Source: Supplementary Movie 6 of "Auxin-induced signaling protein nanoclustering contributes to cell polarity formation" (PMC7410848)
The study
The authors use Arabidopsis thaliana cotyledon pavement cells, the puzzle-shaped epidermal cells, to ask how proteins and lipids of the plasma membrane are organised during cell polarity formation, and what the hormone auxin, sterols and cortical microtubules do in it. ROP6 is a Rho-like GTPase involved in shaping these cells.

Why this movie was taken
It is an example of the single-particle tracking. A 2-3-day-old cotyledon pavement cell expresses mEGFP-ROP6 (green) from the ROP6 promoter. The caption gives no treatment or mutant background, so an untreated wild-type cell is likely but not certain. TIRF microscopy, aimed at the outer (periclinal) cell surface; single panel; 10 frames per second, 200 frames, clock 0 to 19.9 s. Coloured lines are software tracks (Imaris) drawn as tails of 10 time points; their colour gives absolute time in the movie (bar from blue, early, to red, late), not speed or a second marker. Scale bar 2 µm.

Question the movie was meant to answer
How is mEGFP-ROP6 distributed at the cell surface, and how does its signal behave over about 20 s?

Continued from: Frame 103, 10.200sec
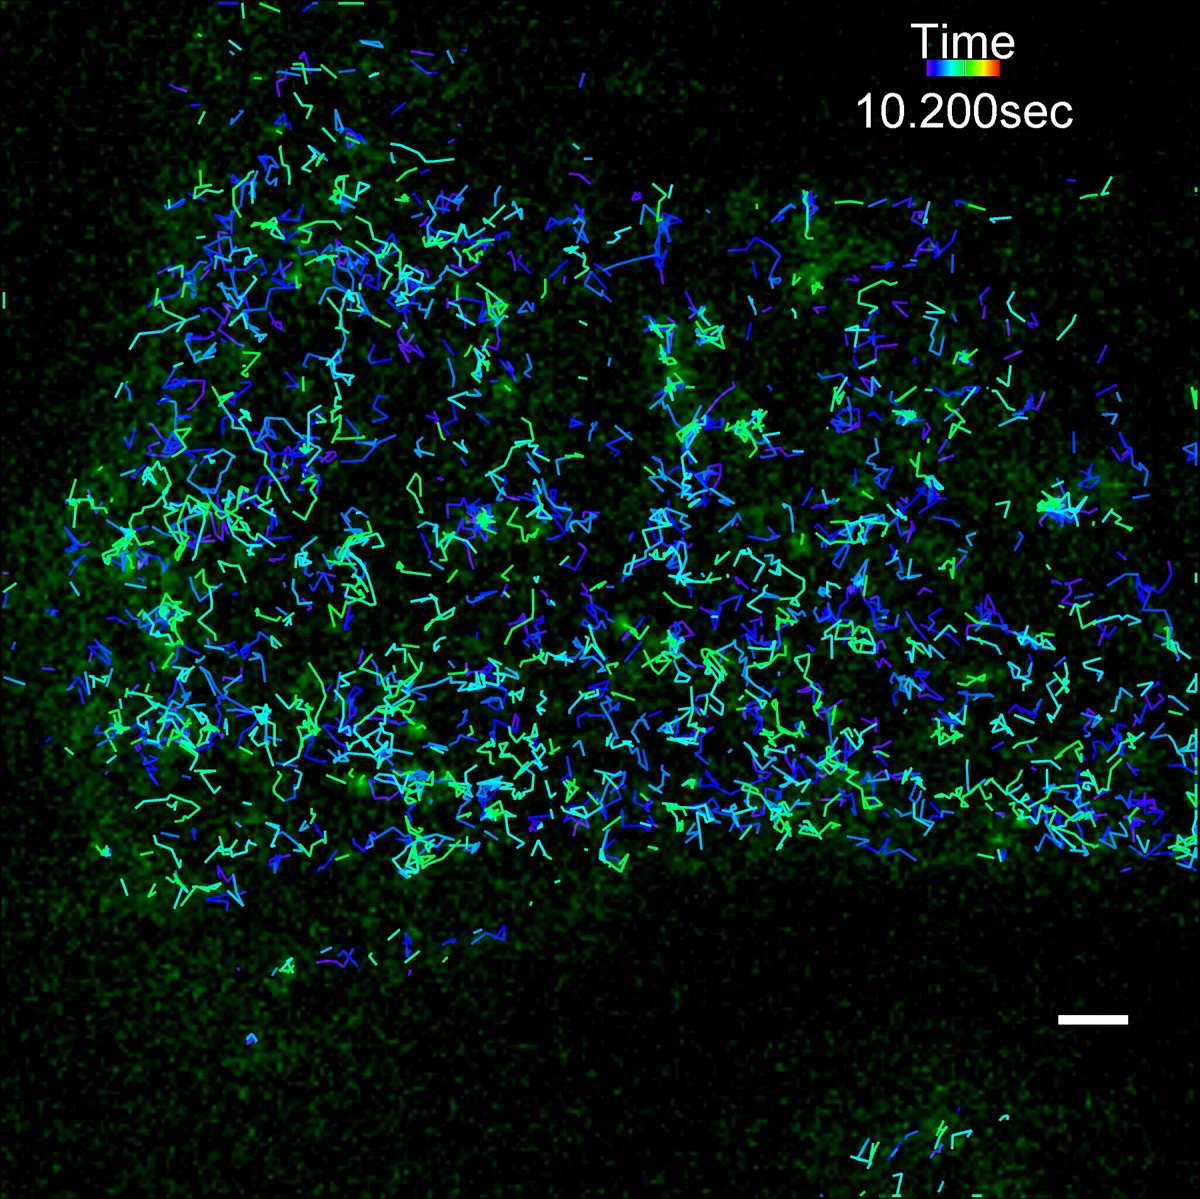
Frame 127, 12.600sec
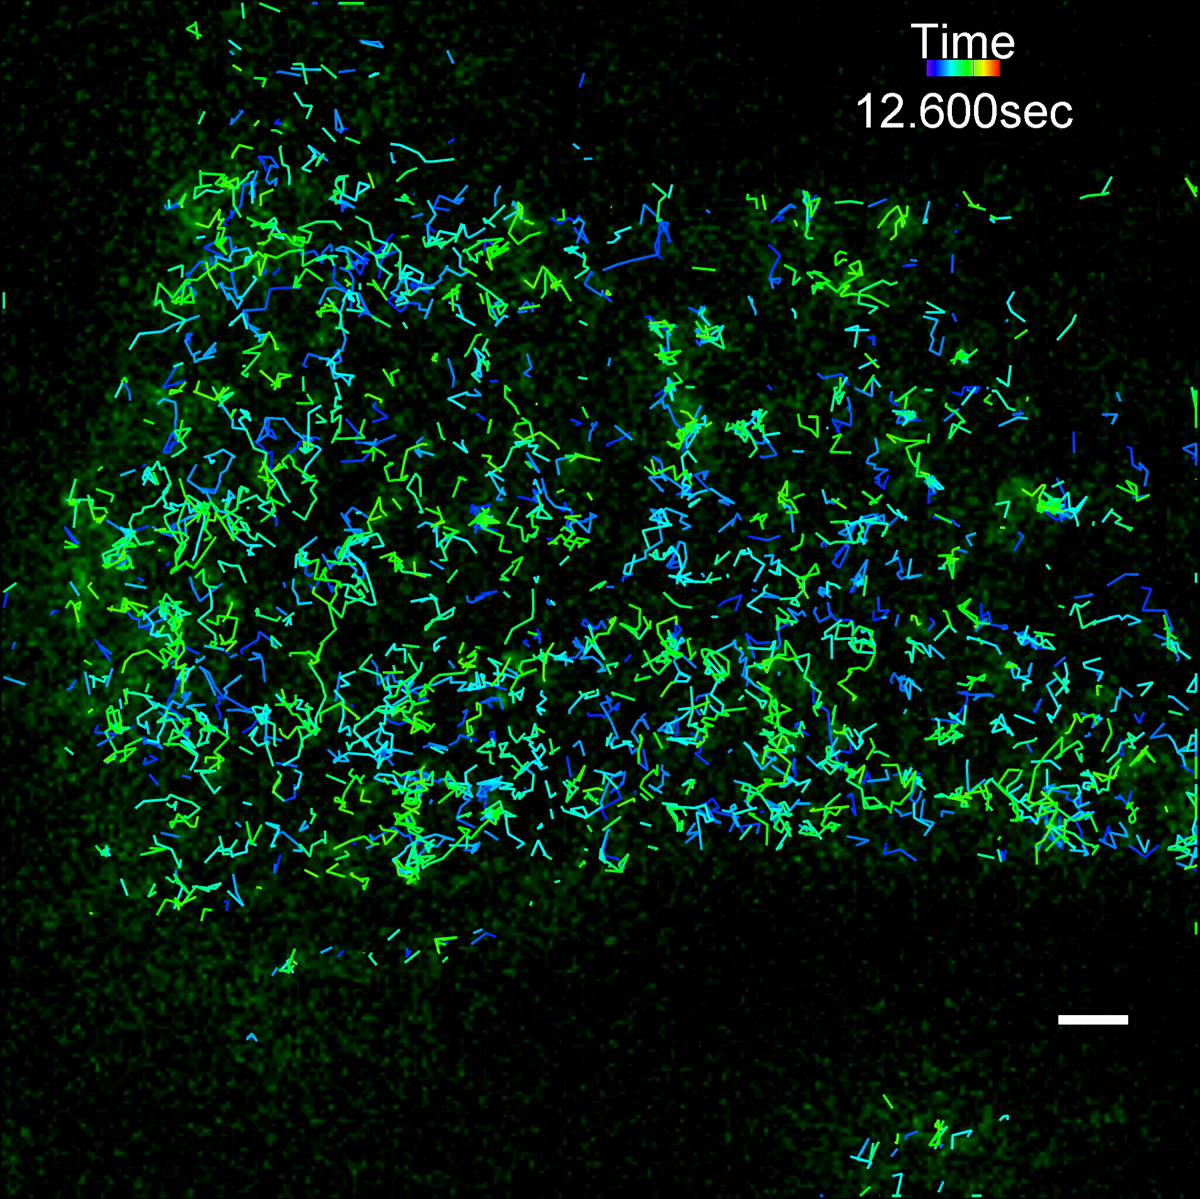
MEGFP-ROP6 is still held repeatedly at some sites, but how tightly differs between them. In the upper-right area that lit up by 10.2 s, fresh paths now spread over about 3 µm, and separate ones appear just beyond it by 12.6 s. ROP6 there is probably loosely enriched and still moving, which fits a broad lipid-favourable region or a local membrane shift into the evanescent field better than one tight trap. Near the left cell margin, the diffuse signal brightens from about 11 s and the first new paths appear in it before 12.6 s, so another broad area is filling.

Other sites stay compact. The knot left of the middle brightens again with new paths up to about 11.4 s, both ends of the central patch gain paths, as does the spot near the right side at about 12 s, and a cluster about 1 µm wide forms right of the middle from about 11 s. The site just right of the central patch gains little.

The earliest paths have now disappeared because each stays drawn for 10 s. Recurring clusters therefore reflect recent visits, though blinking or cross-linked tracks remain possible.

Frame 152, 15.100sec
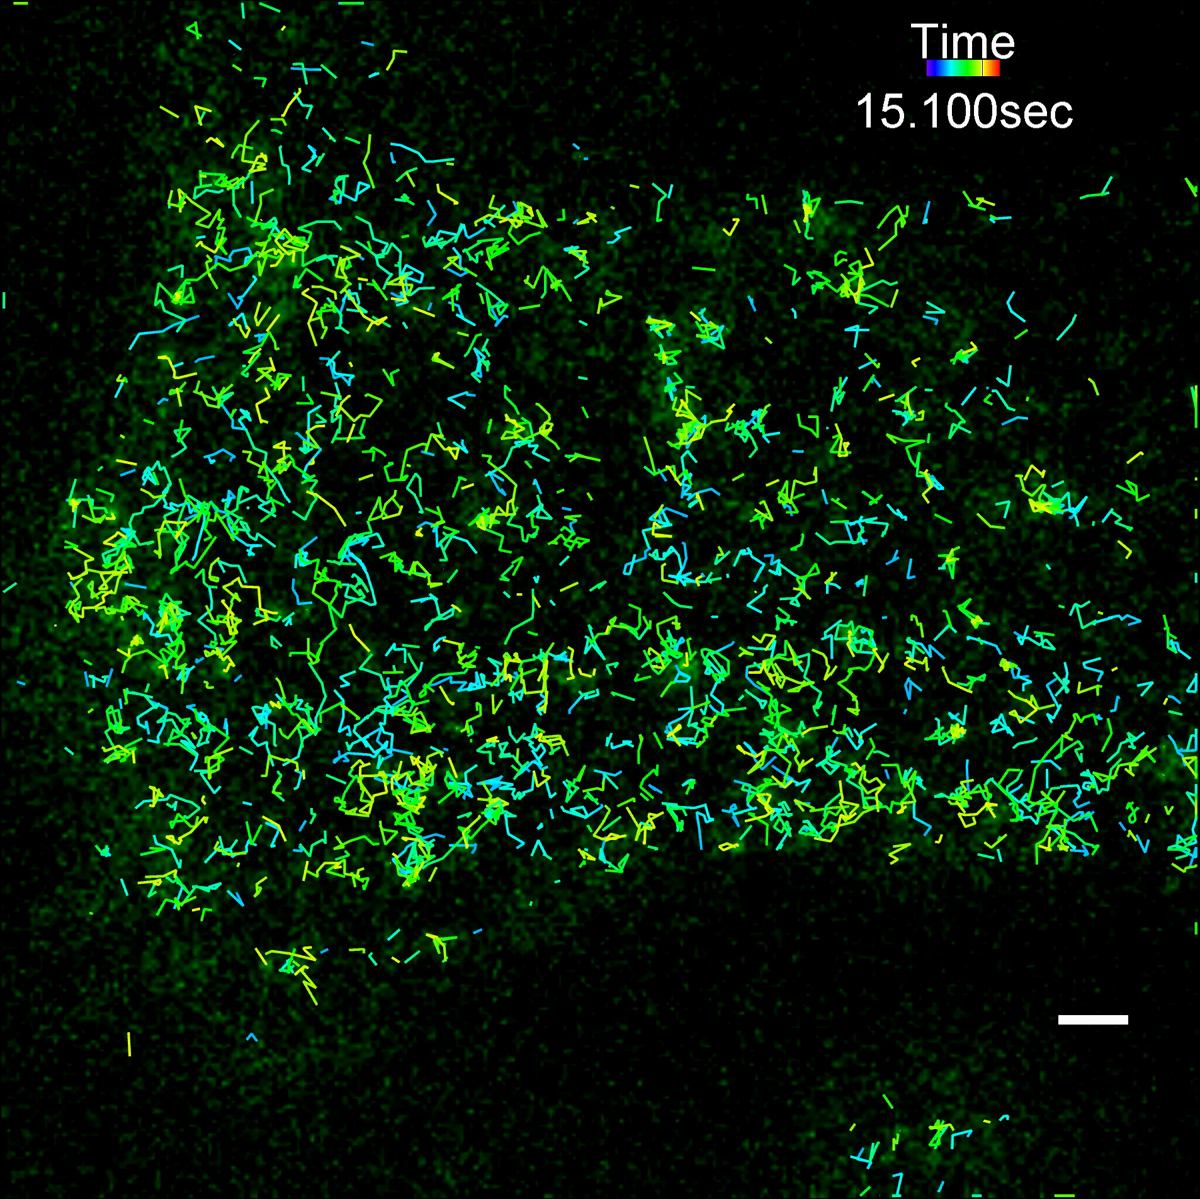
MEGFP-ROP6 still wanders and is held at scattered sites, and the places gaining new paths are shifting. The strongest gathering is near the left cell margin, where signal was already diffuse: new paths fill an area about 2 µm wide from the start of this interval, mostly by about 14.2 s, and then nearly stop. A similar, looser gathering builds in the lower left of the cell surface and peaks near 14.7 s. ROP6 is probably enriched in both but still diffusing. At the margin, the membrane edge moving into the evanescent field could look the same.

The lower end of the central patch, the spot near the right side and, at about 13.5 s, the knot left of the middle are revisited again, which keeps them the best candidates for lasting domains. The site just right of the patch gains almost nothing, so it was probably temporary.

New paths now arise about a third more slowly than in the first seconds. This fits bleaching and should reduce cross-linking, making the recurring compact sites somewhat more credible, although fixed or slowly moving clusters could also explain them.

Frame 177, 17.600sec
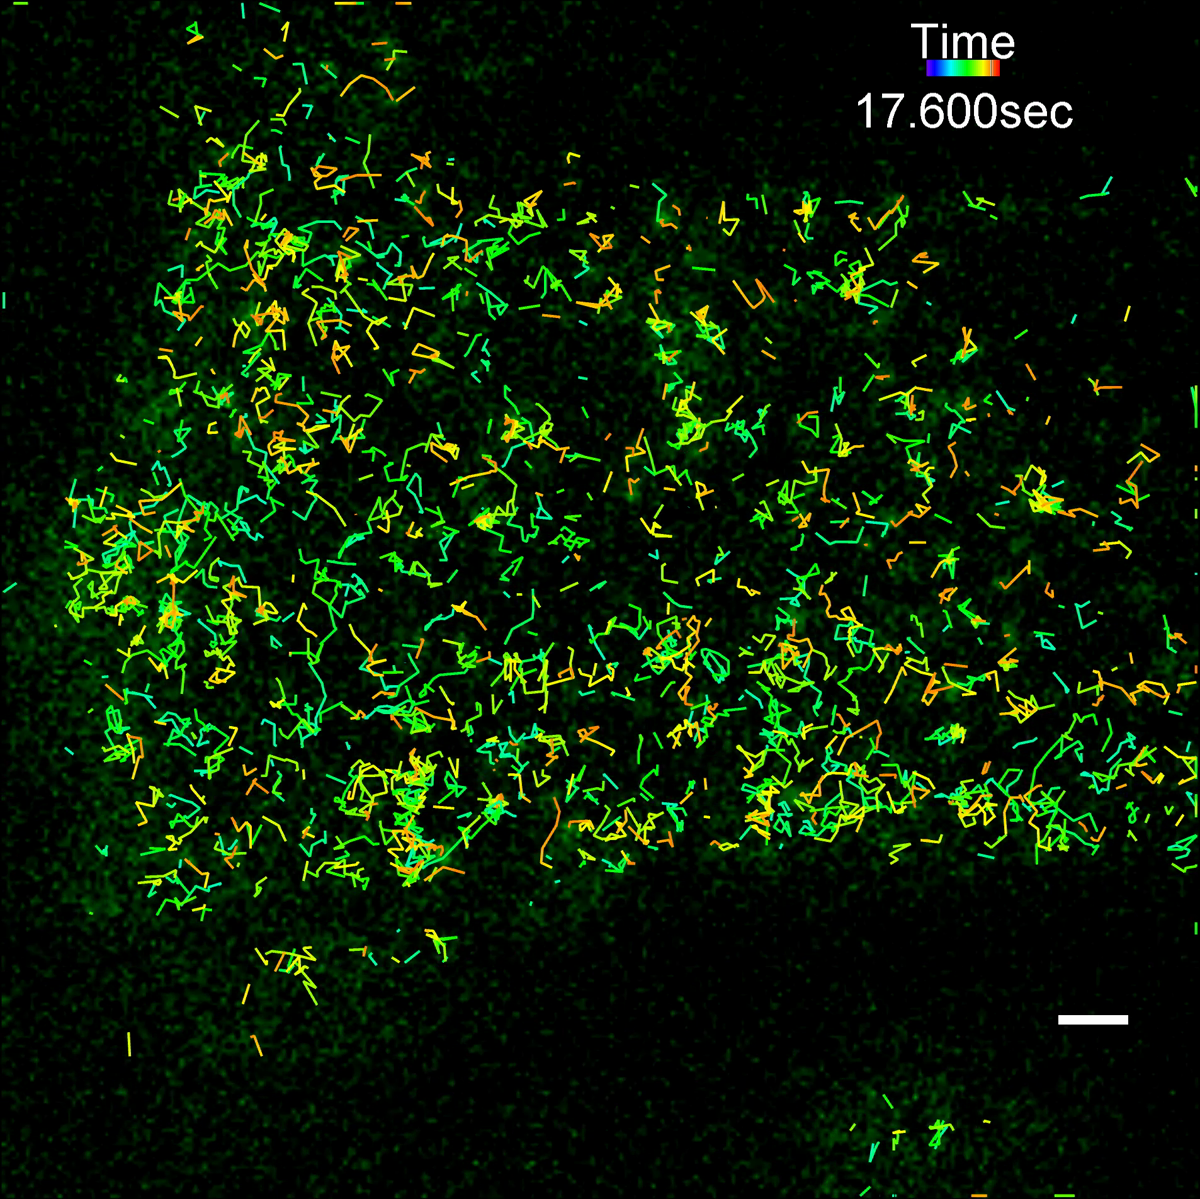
MEGFP-ROP6 still splits between brief local holding and freer wandering, while the places gaining paths shift again. The busiest area is now toward the upper left of the cell surface, where neighbouring sites over about 4 µm fill one after another from about 15 s. New paths there arise at roughly 5-10 times the cell average at their peaks, and the local signal rises to 2-3 times the average, so chance encounters are a weak explanation and ROP6 is probably enriched. Right of the middle, below the central patch, a site already glowing at 15.1 s gathers fresh paths strung over about 3 µm by 17.6 s. In both zones the paths are spread out, so ROP6 there is probably not tightly trapped.

The left margin gains fewer paths than before, so the gathering there was probably temporary. The patch's upper end gains paths, but its lower end and the spot near the right side gain few, which neither confirms nor rules out lasting domains now that bleaching leaves fewer visible molecules.

Near the lower cell edge, one particle covers about 2 µm along a smooth curve in about 0.7 s. With no neighbours sharing its direction, this is better explained by chance diffusion or a linking error than by directed transport.

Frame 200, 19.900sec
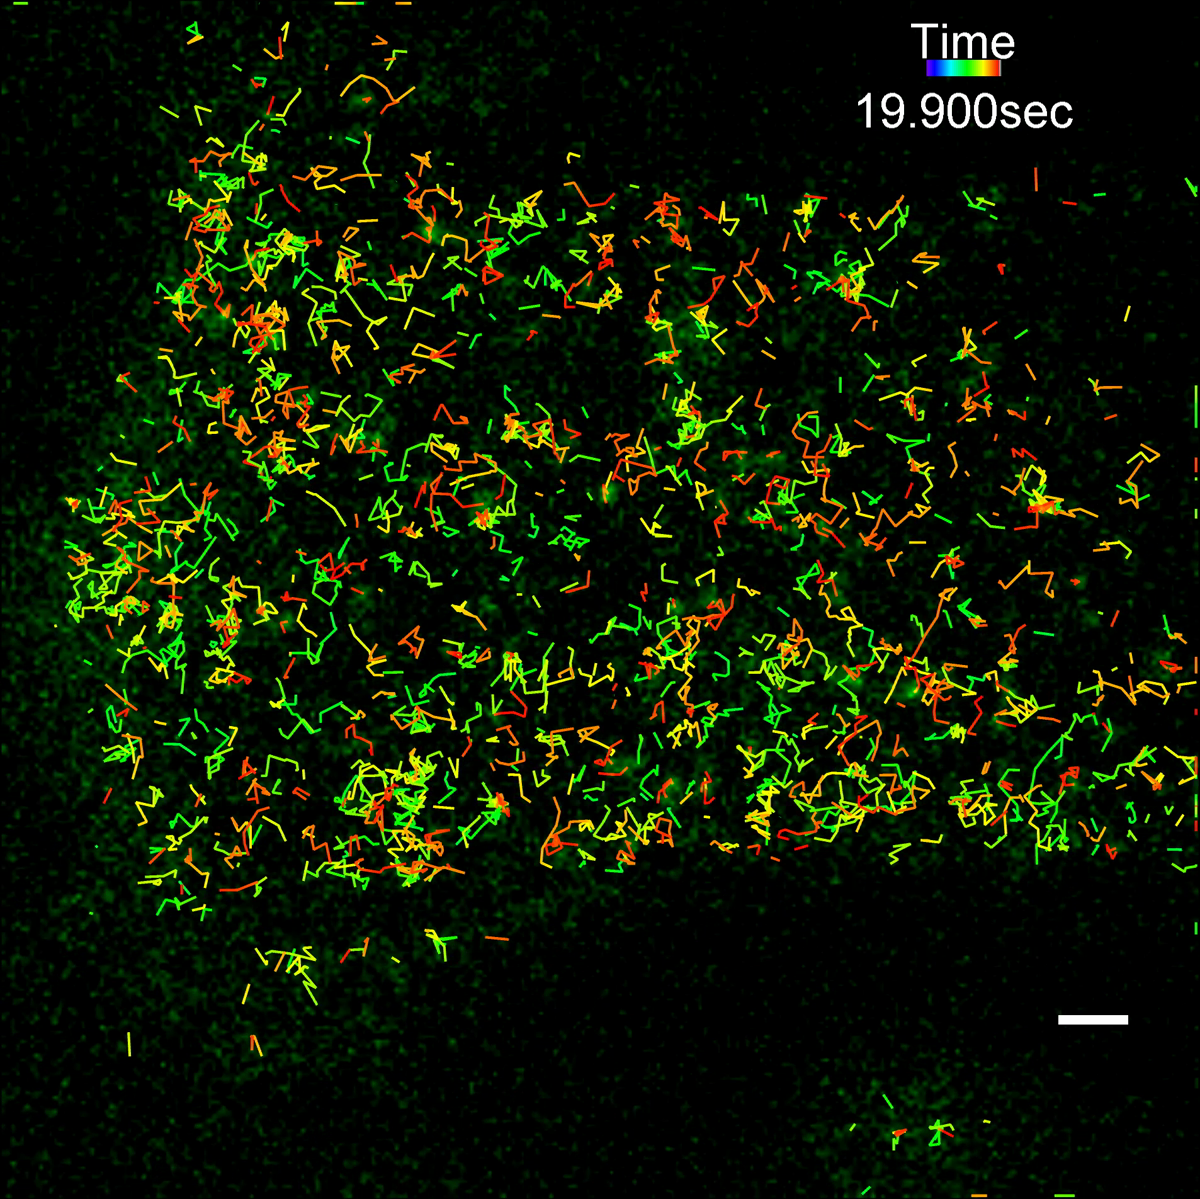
MEGFP-ROP6 ends the recording as it began, with particles wandering in short, turning paths and gathering unevenly on the membrane. The group toward the upper left keeps gaining paths, including a knot about 1 µm wide. From about 17.5 s, paths also gather just above the central patch, where almost none had formed since about 5 s, and from about 18.4 s they spread over 3-4 µm just right of and below it, with faint signal. ROP6 in these areas is probably mobile but locally enriched.

The spot near the right side and, at about 18-19 s, the knot left of the middle are revisited. The central patch keeps about 2.5 times the signal of the membrane on either side, as it did at the start, although its lower end gains few paths. Its dimming therefore matches the general fading, and ROP6 enrichment there has lasted the whole recording.

The overall pattern of bright and dim membrane is still recognisable after 20 s, whereas most places dense in paths have changed within several seconds. This fits mobile ROP6 pausing briefly in a slowly changing membrane landscape. It cannot show whether GTP loading, sterols or microtubules set these pauses; comparing inactive or active ROP6, or altered lipids, would test that.

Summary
ROP6 is a GTP-switched protein. From other work, lipid anchoring and anionic lipids hold it on the inner leaflet of the plasma membrane, where its active form orders, through RIC1 and katanin, the microtubules that restrain pavement-cell indentations (PMC4389349). At 0 s, mEGFP-ROP6 forms a diffuse pool, scattered spots and an elongated patch about 4 µm long. By 2.7 s, particles follow short, turning paths, mostly within 1 µm, with no shared direction, as expected for lateral diffusion. The patch keeps about 2.5 times the signal of the membrane beside it from start to end, so it is the clearest lasting enrichment. The spot near the right side and the knot left of the middle are revisited at intervals into the last seconds. Other sites are brief, such as the lower-left spot (about 6.1-7.3 s). Broader gatherings come and go: upper right (9-13 s), left margin (about 11-14 s) and upper left (15-20 s). ROP6 probably alternates between diffusing and pausing in domains. The overall dimming also affects areas outside the cell, so it does not show ROP6 leaving the membrane.

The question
The movie answers it partly. Distribution is fairly clear: mEGFP-ROP6 is uneven at the cell surface, as spots and patches over a diffuse pool (0 s, before tracks cover it), and the broad pattern of bright and dim membrane persists for 20 s. Behaviour is clear only in outline. Particles move in short, turning paths (2.7 s), while certain sites are revisited over many seconds (2.7, 10.2, 15.1 and 19.9 s); most other dense clusters of paths turn over within several seconds. From other work, ROP6 in root cells has a mobile and an immobile population (PMC12019552), which would fit. True confinement, residence times and cluster size remain open, because bleaching, blinking and linking errors in crowded areas also shape the tracks. Drawn paths persist for 10 s, so path density reflects recent history. One cell without a comparison cannot show whether auxin, sterols or microtubules matter.

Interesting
1. The elongated patch is flanked by strips with few paths, clearest on its left, where a strip about 1 µm wide gains almost none in 20 s. The signal in that strip is no lower than in nearby membrane that does gain paths, so membrane bending out of the evanescent field is a weak explanation. Small ROP6 clusters may be excluded there, or the tracking may miss faint spots beside a bright patch. Confidence in the pattern is moderate, in exclusion low. Co-imaging an inert membrane marker and testing the spot detection on it would separate these.

2. The map of ROP6 brightness stays similar over 20 s, while the map of new paths resembles itself mainly from one few-second period to the next. ROP6 may pause at short-lived nanodomains within a stable membrane landscape, perhaps set by lipids, wall contacts or microtubules, although a fixed membrane contour would also keep the brightness pattern constant. Confidence is moderate for the pattern, low for the cause. A microtubule label, oryzalin and an inert membrane marker would test it.

3. mEGFP-ROP6 paths are about twice as wide (median about 0.6 µm) as those of flotillin1-mVenus or TMK1-GFP in the companion movies (about 0.3 µm). A small lipid-anchored switch may move more freely than a receptor kinase or a scaffold, meeting them only briefly. Confidence is low to moderate, since each is one movie, ROP6 spots are dimmer and frame intervals differ. Sparse photoconvertible ROP6, tracked with sterol depletion and with GTP- or GDP-locked forms, would test it.

